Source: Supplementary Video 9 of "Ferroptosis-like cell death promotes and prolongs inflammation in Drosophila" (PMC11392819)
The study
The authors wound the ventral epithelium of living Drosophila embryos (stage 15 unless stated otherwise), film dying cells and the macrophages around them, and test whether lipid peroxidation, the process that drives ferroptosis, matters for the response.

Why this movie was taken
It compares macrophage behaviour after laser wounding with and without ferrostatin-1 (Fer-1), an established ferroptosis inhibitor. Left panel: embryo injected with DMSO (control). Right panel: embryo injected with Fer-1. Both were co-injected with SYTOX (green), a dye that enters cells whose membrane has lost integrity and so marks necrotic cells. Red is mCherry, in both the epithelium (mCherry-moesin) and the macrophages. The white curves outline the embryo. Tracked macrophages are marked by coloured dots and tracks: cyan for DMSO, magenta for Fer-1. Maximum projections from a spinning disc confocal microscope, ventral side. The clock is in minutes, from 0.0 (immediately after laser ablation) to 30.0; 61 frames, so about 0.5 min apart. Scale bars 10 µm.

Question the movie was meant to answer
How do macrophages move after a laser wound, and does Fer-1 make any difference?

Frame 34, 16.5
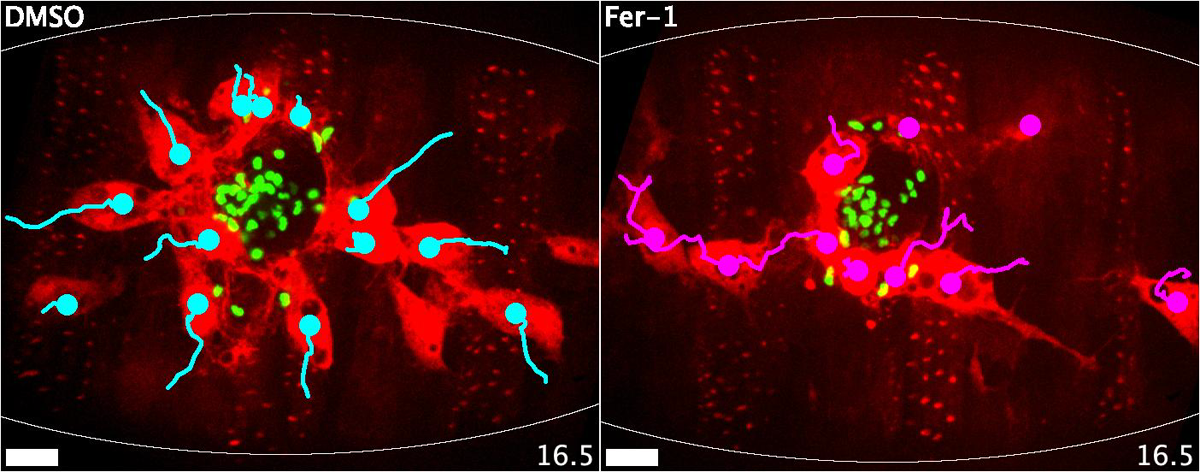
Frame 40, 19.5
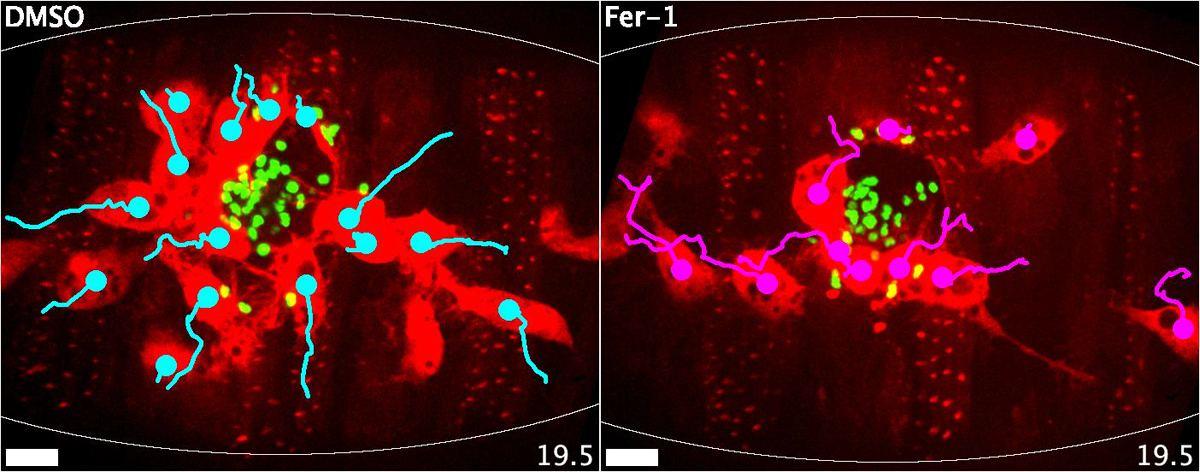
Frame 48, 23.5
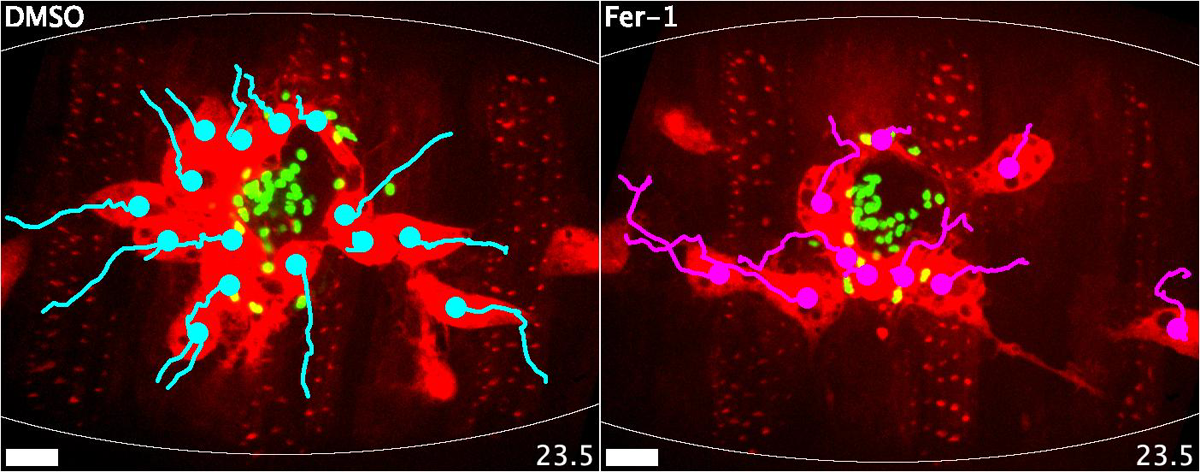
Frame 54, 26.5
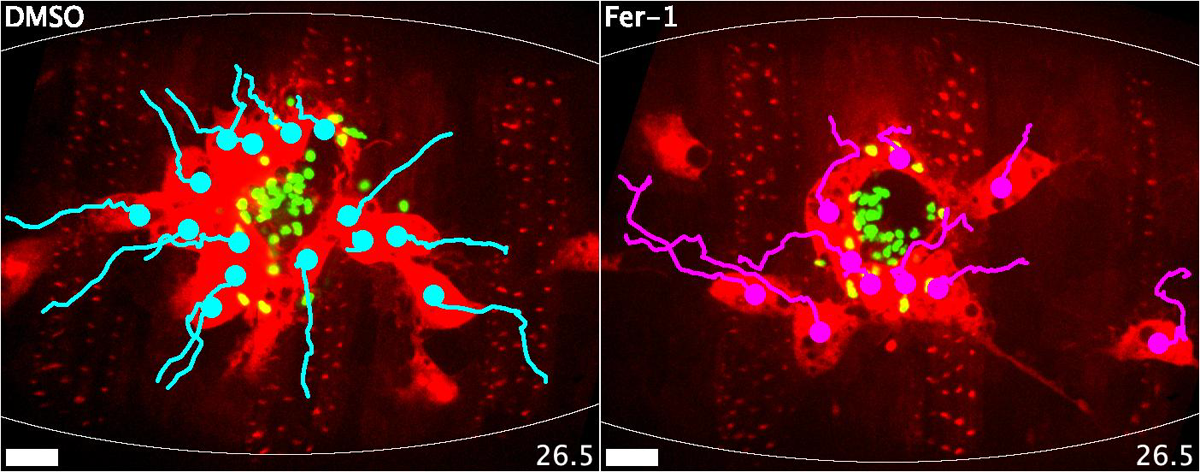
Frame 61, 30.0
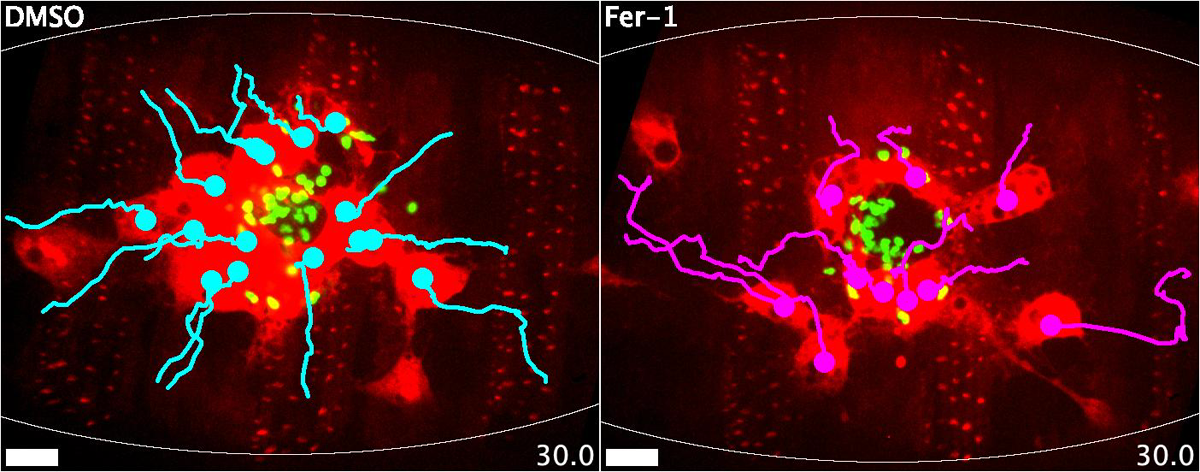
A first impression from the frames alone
A long-wandering Fer-1 macrophage switches abruptly to a fast straight run toward the cluster. Seen: after its track begins near 7.5 min, this cell loops with no net approach for about 18 minutes. From about 26 min it covers roughly 21 µm in 3.5 minutes, almost straight, and its tail retracts as it rounds up. Established: fly haemocytes usually migrate at a few µm/min and can be guided by wound cues. Inference: the step-like onset looks more like a threshold or a local trigger than a steadily weaker gradient. Its path runs close to the long process extended by a macrophage at the wound, so contact or guidance along that process is possible. Notes 8 and 9 describe the run but do not consider this trigger.

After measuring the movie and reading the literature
Late macrophage sprint is real, its trigger unproven
One macrophage that had dawdled at the picture's edge for 18 minutes crawled quickly and almost straight toward the wounded area, but it had earlier touched a long arm of a recruited macrophage and then backed away, so touching alone does not explain the start.

What could not be tested comes first: with one cell, no z-stack and no unwounded film, the cause of this run cannot be shown.

The run itself is real. The outermost tracked macrophage on the right of the Fer-1 embryo barely moves at 24-25.5 min, then covers 24 um by 30 min, or 26 um after drift correction, along a nearly perfect line. Its best 3.5-minute speed, 6.5 um/min, ranks first of 25 tracks in the two embryos; the best DMSO cell reaches 4.2.

Two details need correcting. The embryo slides right by about 14 um near this cell, against the run. The earlier 'loop' is partly that slide, and relative to the wound the cell came closer (65 to 58.5 um), then backed away to 65. Between 16 and 26 min much of the cell lay outside the panel, so its recorded position is that of the visible part. The dot's speed ramps over about 3 min. The leading edge sets off promptly at frame 53, while the rear stays fixed for about two minutes and then snaps forward. The top speed therefore includes tail release.

The first reader proposed contact with a recruited macrophage's long process. Two contact episodes precede the run. The stronger, at about 10-14.5 min, is followed by retreat, resembling contact inhibition, known in these cells though reported absent near pupal wounds. The fainter, at 24.5-25 min, comes 1-1.5 min before onset. So 1 of 2 fits, in a projection. Guidance along the process is unlikely: the run lies on a different line, aims near the recruited cluster, and clearly meets the process again only at 28-30 min.

In 1 of 3 other movies, Video 1 without Fer-1, one hovering macrophage also pulls in its tail and joins the wound mass at about 25-29 min, at 4-5 um/min judged by eye. The other two could not test it. Dependence on Fer-1 is neither shown nor excluded.

Fig. 6a draws this very track, and the paper reports lower directionality but unchanged speed with Fer-1. The passages read do not discuss run onset. The nearest paper opened describes later responses of more distant haemocytes, but it found bias, not persistence, changed by wounding, which sits awkwardly with a sharp switch. Ordinary late recruitment, sped up as the tail releases, remains the likeliest reading at about 65%. The unusual speed and the faint touch speak against certainty, and a chance run is possible.

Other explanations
1. Contact with the recruited cell's process triggers the run (about 12%). Of 2 contact episodes before the run, 1 was followed by it. For: at 24.5-25 min the tip bends up toward the cell with a faint bridge (connection/background ratio 1.33 in frame 50 against 1.12-1.15 in neighbours), 1-1.5 min before onset. Against: the longer, stronger contact at about 10-14.5 min (ratio up to 1.54) was followed by retreat from 59 to 65 um; the bridge is gone in frames 52-53 when the run starts. The needed tests (z-stack, severing, many cells) cannot be run here.
2. Guidance along the process (about 5%). Its slope is 20-34 degrees where the fit is sound; the run is 7 degrees off horizontal on a separate line; clear re-contact comes only at 28-30 min.
3. Spontaneous run in a chance direction (about 15%): cannot be excluded with n = 1 and no unwounded movie.
4. Contact inhibition may explain the earlier retreat, not the run: established in dispersing haemocytes, but reported not to apply close to pupal wounds.
5. Drift or tracking artefact: excluded for the run, because drift opposes it and correction lengthens it; it does contribute to the apparent looping.
6. Release after digesting an engulfed corpse: no support, the vacuole is still visible during the run.

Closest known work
Nearest, PMC4985561 (opened): pupal haemocytes further from a wound respond later, as an outward wave of bias; persistence unchanged; contact inhibition not seen near wounds. Same: late directed approach. Differs: population statistics in pupal wing; what is left as new is only one cell's sharp onset in an embryo.
PMC4398973 (passages opened): contact inhibition in embryonic haemocytes, forward acceleration on lamella contact, then repulsion and fast lamellar retraction. Same: contact then separation before the run. Differs: developmental dispersal, not a wound.
PMC8321020 (passages opened): haemocyte motion after contact in embryos; no wound seen in the passages.
PMC8060507 (passages opened): active Spitz undermines recruitment of distal macrophages; random migration tracked at stage 15.
PMC7372224 (abstract only): neutrophils switch from patrolling to swarming by paracrine relay; an analogy only.

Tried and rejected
Drift as the cause of the run: rejected, it opposes the run. Running along the process: not supported by angle and timing. Automatic process-slope fits in frames 53, 54, 57 and 58 picked up the moving cell and were discarded. Vacuole loss as trigger: no support. Fer-1-specific behaviour: not shown; one similar late approach in Video 1, but no DMSO track reaches this speed. DMSO tracks were corrected with a smooth drift fit based on a check, so their speeds are approximate. Whole-panel drift estimates in a check were partly unstable for the Fer-1 boxes and were replaced by a check, whose boxes still differ (39-78 px by frame 61). The first script failed on an import.

